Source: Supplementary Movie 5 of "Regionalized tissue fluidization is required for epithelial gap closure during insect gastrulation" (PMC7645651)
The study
The authors film the serosa, a non-dividing extraembryonic epithelium, as it spreads over the egg and closes ventrally at an opening called the serosa window. They ask how its cells behave and what the tissue's mechanical properties are.

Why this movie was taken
To follow chosen rows of serosal cells over time, one group dorsal and one ventral, near the leading edge. The embryo was injected with LifeAct-eGFP mRNA (cortical F-actin, greyscale) and imaged by multi-view light-sheet microscopy (5 views). The egg surface is unwrapped into a flat map: anterior left, dorsal top, ventral bottom. Both halves show the same recording; the same cell rows are marked with coloured dots (left, one colour per row) or yellow lines (right). Clock hh:mm, 00:00 to 04:18; in the first frame the right half already reads 03:36, so the halves are not always at the same time. No scale bar; map distances are distorted away from the middle.

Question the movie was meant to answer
How do the positions of cells within and between the marked rows change over time, and how do the two groups compare?

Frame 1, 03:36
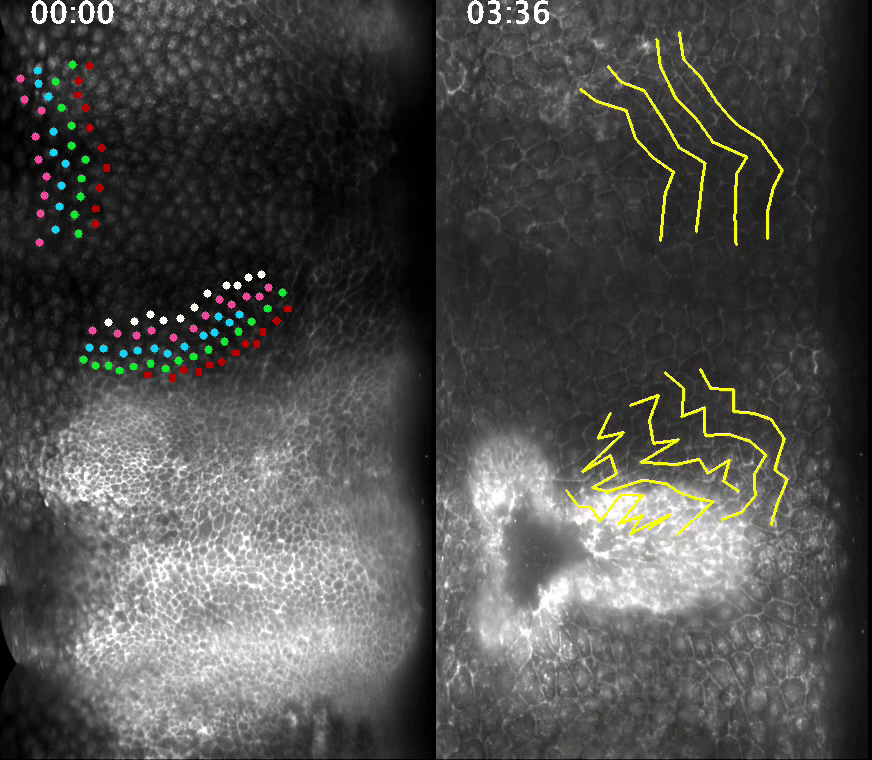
The Tribolium blastoderm has separated into two tissues: the serosa, a non-dividing cover that must spread over the whole egg, and the embryonic rudiment (future embryo and amnion), which condenses and folds inward beneath it. At 00:00 the rudiment is a ventral field of small, tightly packed cells with strong LifeAct signal, so it is rich in cortical F-actin, while the dorsal and anterior serosa is much dimmer.

As in other epithelia, a sheet that cannot divide can cover more surface by flattening its cells, but to close around a hole its rim must also shorten. It could do so by constricting rim cells or by letting cells exchange neighbours and leave the edge. Marked rows test this: four dorsal rows and five ventral rows bordering the rudiment all start in order.

The right half already gives the state at 03:36. Serosal cells look larger, consistent with flattening, and bright tissue surrounds a dark gap at the anterior ventral side, probably the closing serosa window. The dorsal rows have moved posteriorly and spread apart but stay roughly parallel. The ventral rows have moved toward the ventral side and zigzag, most tightly near the window, which suggests that cells there rearranged. The path between these states remains to be seen.

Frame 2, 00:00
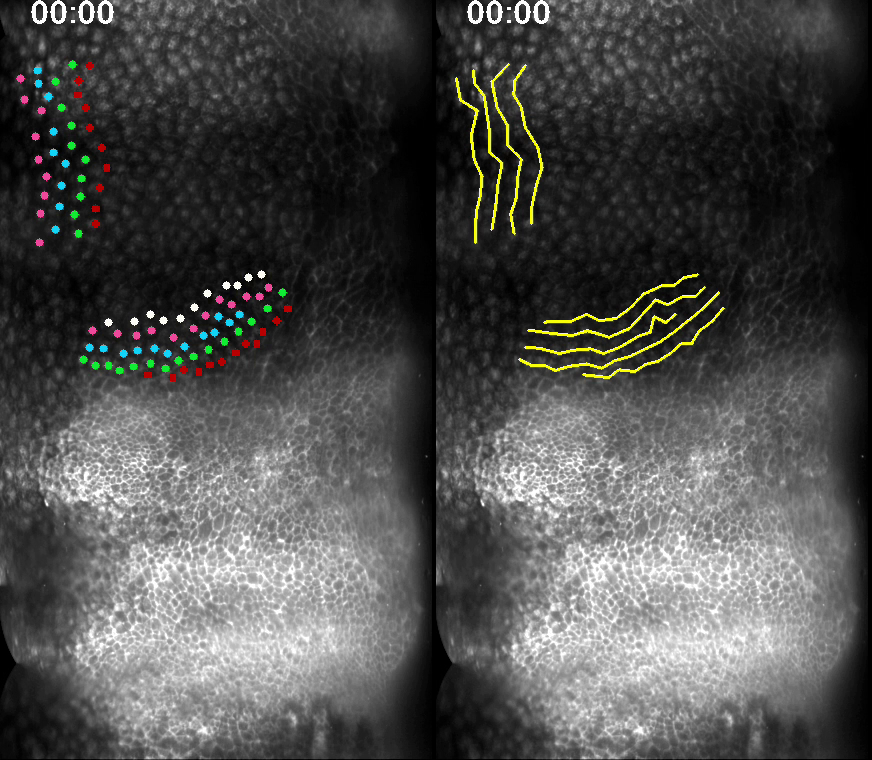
No developmental time passes here: the yellow-line half returns to 00:00, so the tissue did not reverse. This does give the missing baseline. The ventral rows begin as nearly smooth, parallel arcs beside the actin-rich rudiment, with only one noticeable kink, so most of the zigzagging at 03:36 arose as the serosa spread.

Compared with this start, the dorsal rows at 03:36 lie about twice as far apart. Their lengthening is graded: the most anterior row gains only a few percent end to end, the most posterior about 40%. The dorsal serosa therefore extends mainly along the anterior–posterior axis but also, toward its posterior, around the egg, probably by cells flattening while keeping their neighbours. Ventrally, the two rows closest to the rim end up about a third shorter end to end despite their zigzags, while the outermost row keeps its length. That pattern suggests cells near the rim intercalated or moved out of line as the edge shortened, although map distortion limits exact comparison and the exchanges themselves have not yet been seen.

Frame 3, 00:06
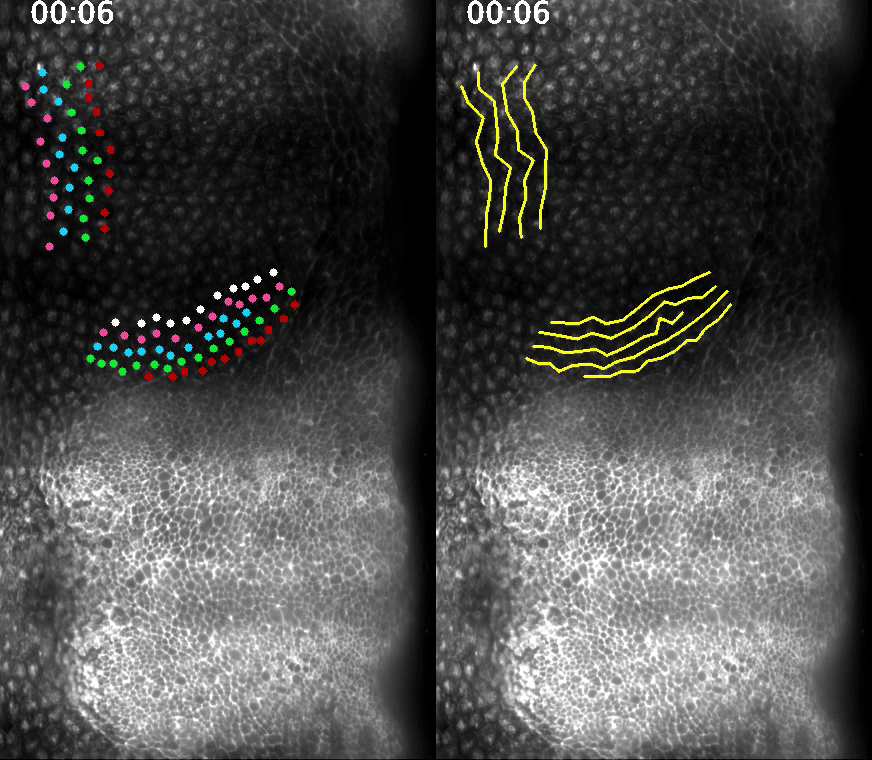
Over these first six minutes the serosa moves as a coherent sheet. Dorsal and ventral marked cells both shift slightly posteriorly, by similar amounts, while row order, spacing and most bends persist, including the kink already present in the middle ventral row. I see no clear neighbour exchange among the marked cells, and the dorsal rows have not begun to separate. The spreading and zigzagging seen at 03:36 must therefore develop later. A shared shift like this could be early tissue flow toward the posterior, or partly a change in how the egg was mapped.

The actin-rich rudiment looks more reorganised than the serosa: its two anterior lobes are easier to distinguish and the dark notch between them appears narrower. Because the posterior map boundary and the ventral image change abruptly too, much of this is probably reprojection or view fusion, so I would not read it as rapid condensation or folding.

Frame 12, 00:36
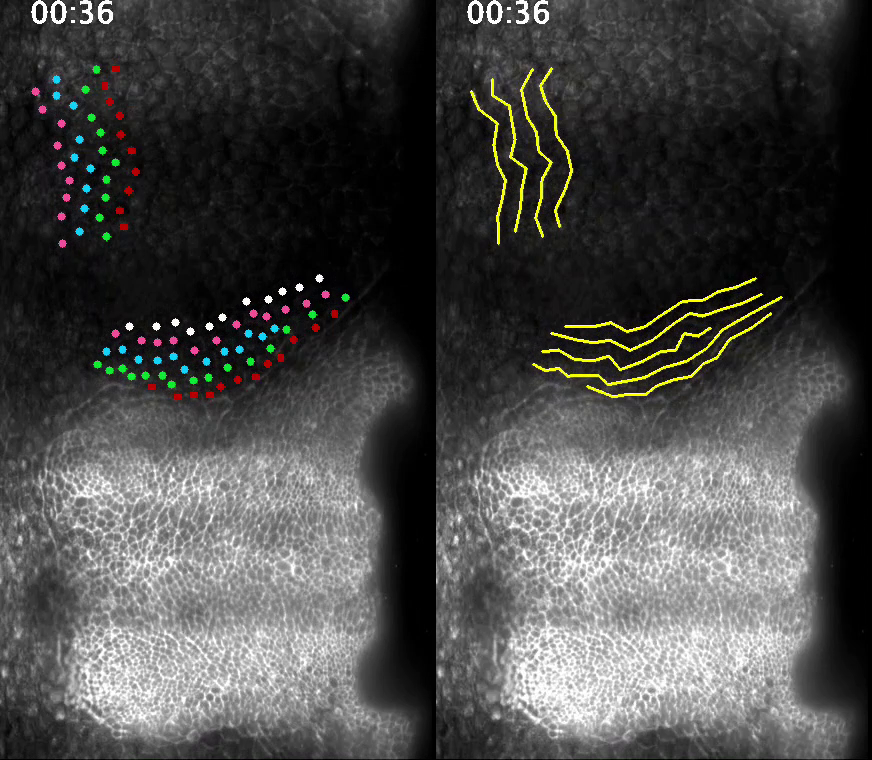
The serosa has begun to stretch, and its ventral part does so first by expanding rather than converging. The ventral rows lengthen by roughly a fifth and also move apart, with their posterior ends pulling ahead, especially in the last ten minutes. The dorsal rows separate by a similar fraction along the anterior–posterior axis but barely change length. Row order and most bends persist in both groups, so cell flattening, probably under tension, explains this better than neighbour exchange. The shortening near the rim inferred at 03:36 must therefore come later.

Meanwhile the rudiment condenses. Large rounded cells scattered through it early, probably in mitosis, largely disappear by about 00:18, leaving smaller, more crowded cells, some elongated dorsoventrally. Its posterior edge then retreats anteriorly and becomes scalloped, probably the start of posterior infolding, though the map is least reliable there. A thin LifeAct-rich line now marks parts of the serosa–rudiment border, perhaps an early actin cable.

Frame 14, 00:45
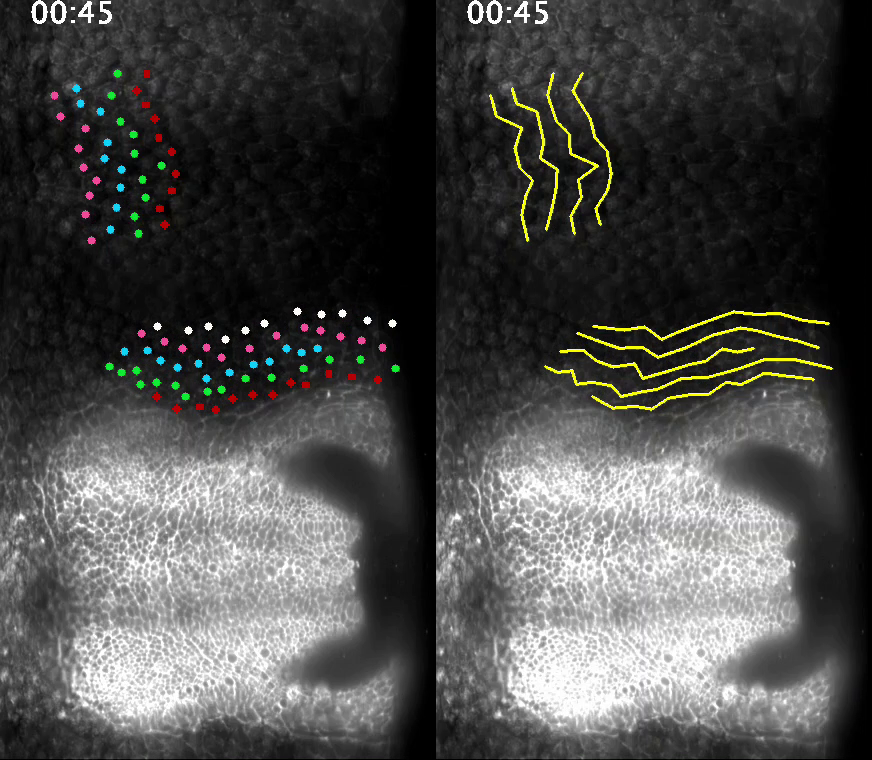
The posterior rudiment is now folding inward, and the serosa is drawn after it. At its posterior end, the two lateral scallops deepen into dark pockets reaching anteriorly on either side of a median tongue that stays at the surface. Dimmer tissue remains outside each pocket, as expected if a horseshoe-shaped amniotic fold is forming with the rudiment's flanks sinking beneath it. This strengthens the infolding reading. The dark areas are probably tissue leaving the mapped surface layer, not lost cells.

The ventral serosa responds most posteriorly. Its rows' posterior ends swing ventrally and posteriorly while their anterior ends move less, so the rows turn nearly parallel to the egg's long axis. They lengthen by roughly 10–20%, the outermost most, so the near-rim cells are still not converging. Dorsal rows move posteriorly and separate by about a quarter without lengthening. One cell in the third dorsal row suddenly juts toward the fourth, but row order holds, so stretching still dominates over neighbour exchange.

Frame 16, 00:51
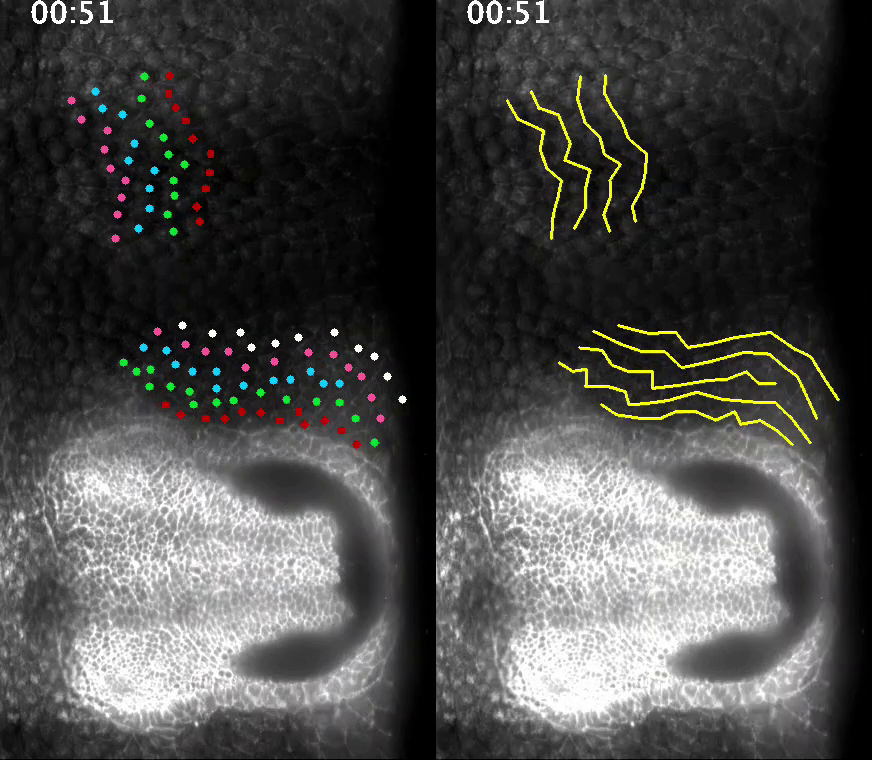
The posterior amniotic fold is now a continuous horseshoe. Dim tissue with larger LifeAct-outlined cells comes round from the posterior pole and borders the whole dark pocket, while the rudiment's posterior edge retreats further and both arms of the pocket advance anteriorly. In other work, the dorsal lip of this fold travels over the pole, rolling inward, and then moves anteriorly over the ventral face (PMC6794076); here it is probably drawing the future amnion and adjoining serosa over the rudiment in that way.

The ventral serosa wraps around this rim. Its posterior cells turn sharply ventrally and most stop moving posteriorly, and the last cells of the inner two rows already edge anteriorly. Its anterior cells keep drifting posteriorly, so the rows bend round the corner. The row nearest the rim becomes about a tenth shorter end to end and gains a kink, whereas the outermost keeps its length. This may be the first sign of edge shortening, but bending and distortion near the pole contribute, and no neighbour exchange is clear.

The dorsal rows shift posteriorly and separate slightly, without lengthening. The third row's jutting cell falls partly back but stays out of line, so it may be uneven stretching rather than a completed rearrangement.

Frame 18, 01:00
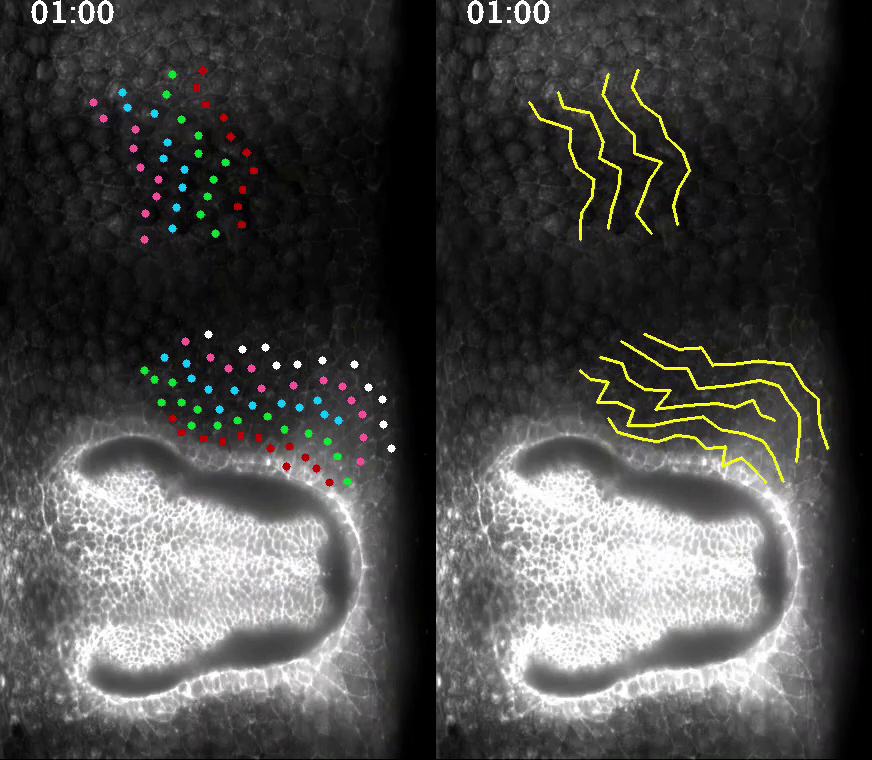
The amniotic fold now encircles most of the rudiment. Dark grooves first appear separately beside the two head lobes and then join the posterior horseshoe, so the head folds probably start on their own rather than by anterior spread of the posterior pocket, as described in other work (PMC6794076). The posterior fold meanwhile advances anteriorly over the rudiment. Its rim gains a smooth LifeAct-rich line, probably a contractile actin cable, and serosal cells posterior and lateral to it are stretched toward the rim, as if under tension.

The ventral serosa now converges along this edge: all five rows shorten end to end, by roughly 7–13%, while mid-row spacing widens. The posterior ends of most rows now travel anteriorly with the rim, farthest in the inner two. Kinks sharpen and fold back in the inner three rows, and one near-rim cell drops toward the edge beside its neighbour. This favours intercalation over pure stretching, although row bending contributes and individual junction exchanges remain unresolved.

The dorsal rows still only move posteriorly and separate slightly. The third row's jutting cell moves further out of line again, still without changing the row order.

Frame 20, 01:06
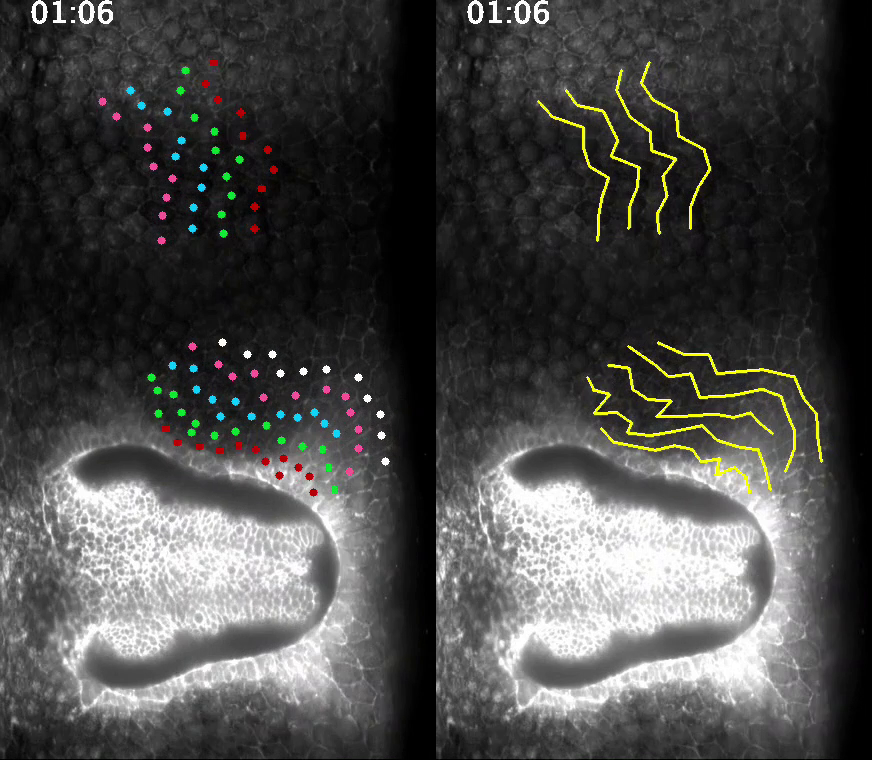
The posterior amniotic fold is now advancing over the rudiment faster than the rudiment's own edge retreats: its rim moves anteriorly about one and a half times as far as the rudiment's posterior margin, so the dark pocket between them narrows. The lateral rims also draw inward slightly. LifeAct-rich cells around the posterior rim are elongated perpendicular to it, consistent with tension across the fold, though the smooth actin-rich line looks less distinct than before.

The ventral serosa keeps flowing with the rim. The posterior ends of all five rows travel ventrally, those of the inner two and the next-to-outermost also clearly anteriorly, while the anterior ends of the four outer rows still move posteriorly. The rows therefore compress, each shortening about 4–7%, and the near-rim row folds into tighter zigzags at its posterior end. This continues the convergence, probably through local intercalation, but no individual junction exchange is resolved.

Dorsal rows keep moving posteriorly and separating, and now lengthen by about 2–8%. Their order holds, so stretching still dominates there.

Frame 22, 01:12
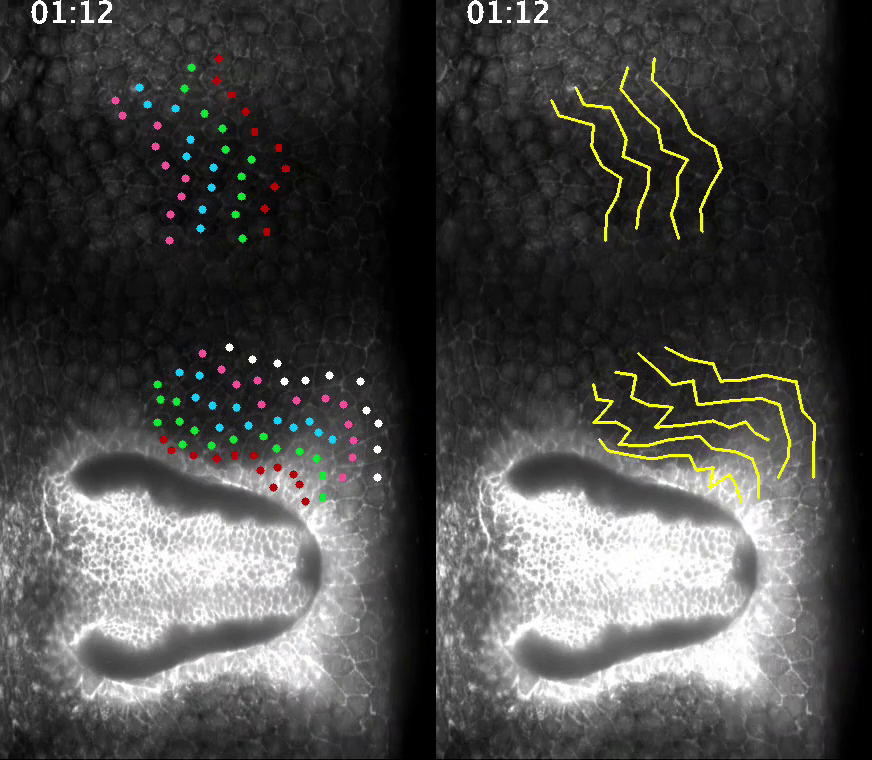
The amniotic fold keeps closing over the rudiment, led by its posterior rim. The rudiment's own posterior margin now recedes almost as far as that rim advances, so the pocket between them narrows little. The lateral rims draw inward more slowly. Serosal cells around the posterior rim remain stretched perpendicular to it, consistent with tension.

The ventral serosa shortens along this edge: all five rows lose another 3–8% end to end as their posterior ends retreat with the rim and, in the outer four, anterior ends still flow posteriorly. Near the rim's posterior corner, one cell of the innermost row drops further toward the edge than its neighbours, deepening a zigzag. That suggests local intercalation as the edge shortens, although I cannot resolve a junction exchange.

Dorsally, anterior–posterior spreading pauses, with mid-row spacing roughly unchanged, while the two posterior rows lengthen about 5–7%. The third row's ventral end surges toward the fourth, but order holds, suggesting uneven stretching rather than mixing.

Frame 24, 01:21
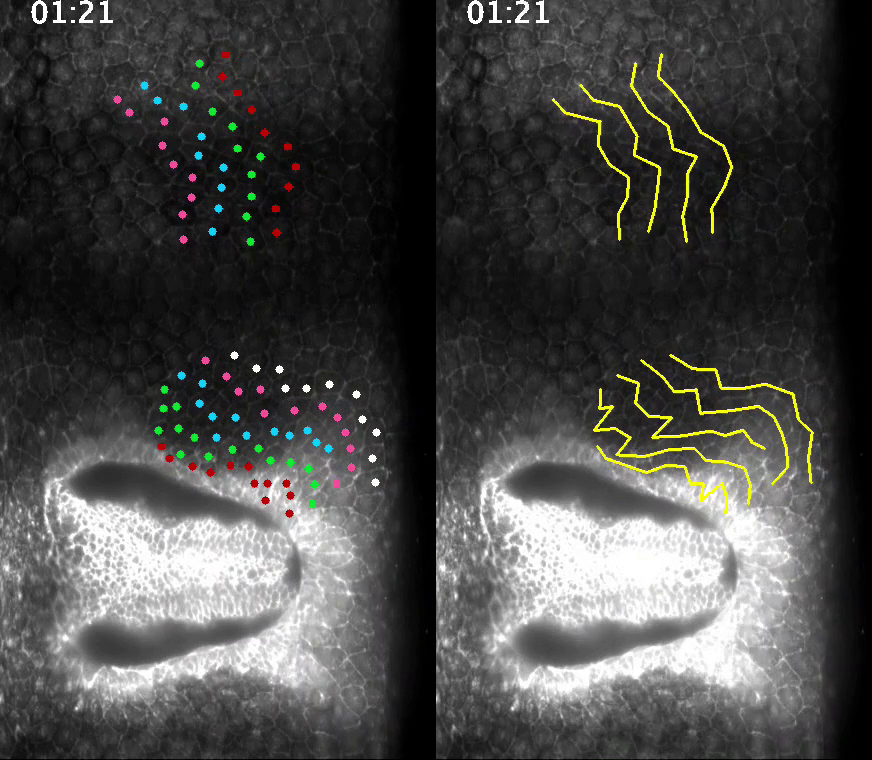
The posterior amniotic fold advances steadily over the rudiment, and the serosal edge beside it keeps shortening. The posterior rim moves anteriorly about twice as far as the rudiment's own margin, so the pocket between them shrinks to roughly half its width. Both lateral rims move inward too. Anteriorly no dark groove crosses between the head lobes, so closure remains strongly lopsided.

Ventral convergence is now graded: the two rows nearest the rim shorten about 6–7% end to end, the outer three about 2–4%. At the rim's posterior corner, the last three cells of the innermost row become stacked nearly in single file across the egg's long axis, and the dropped cell stays out of line. These offsets persist, which favours local intercalation near the edge, probably with some cells leaving it, although junction exchanges remain unresolved.

Dorsal rows do the opposite: they shift posteriorly together, lengthen about 3–5% and keep their order and spacing. The third row's surge does not continue, consistent with brief uneven stretching.

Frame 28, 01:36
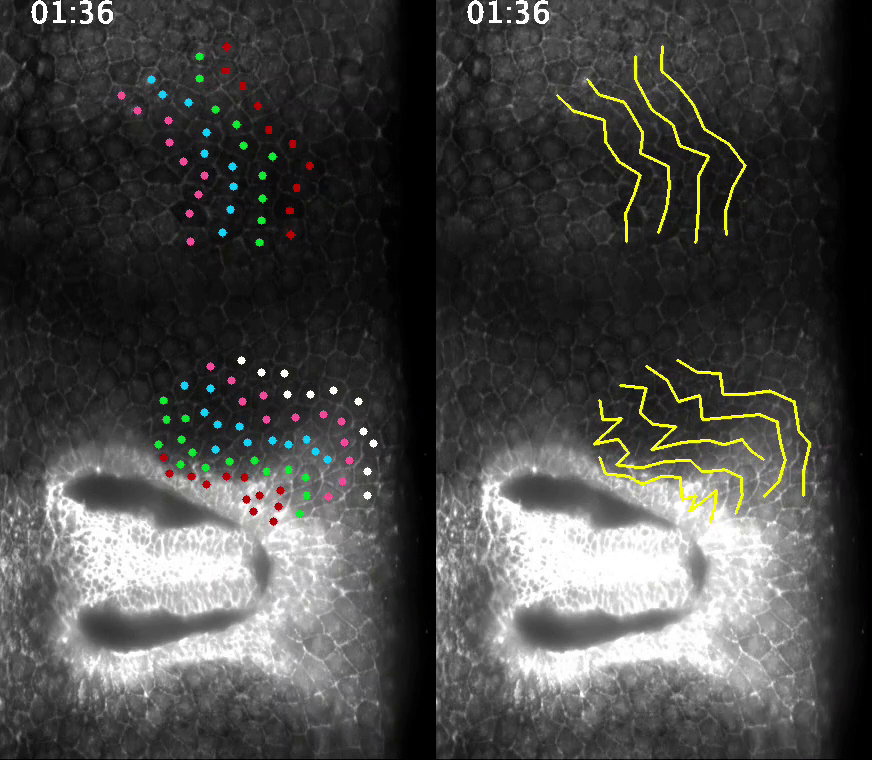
The serosa window is now closing from three sides, while ventral cell convergence concentrates at its rim. The posterior amniotic fold and both lateral rims move inward, reducing the opening's length and width by roughly 13% each; its anterior side stays nearly fixed. The rudiment's posterior margin now recedes about as fast as the rim, so the posterior pocket no longer narrows. At the marked posterior corner, brighter tissue interrupts the dark groove, suggesting that the fold now overlaps the rudiment there.

The whole ventral group drifts toward the window. The innermost row shortens about 12% end to end, the next about 5%, the outer three only 2–3%. At the corner, its last six cells form a compact cluster stepped off the otherwise straight row. This steeper gradient supports intercalation or edge exit, probably under rim tension, though junction exchanges remain unresolved.

Dorsal rows lengthen about 5–7% and shift posteriorly with little change in mid-row spacing. One fourth-row cell juts posteriorly, but row order persists, so stretching still dominates.

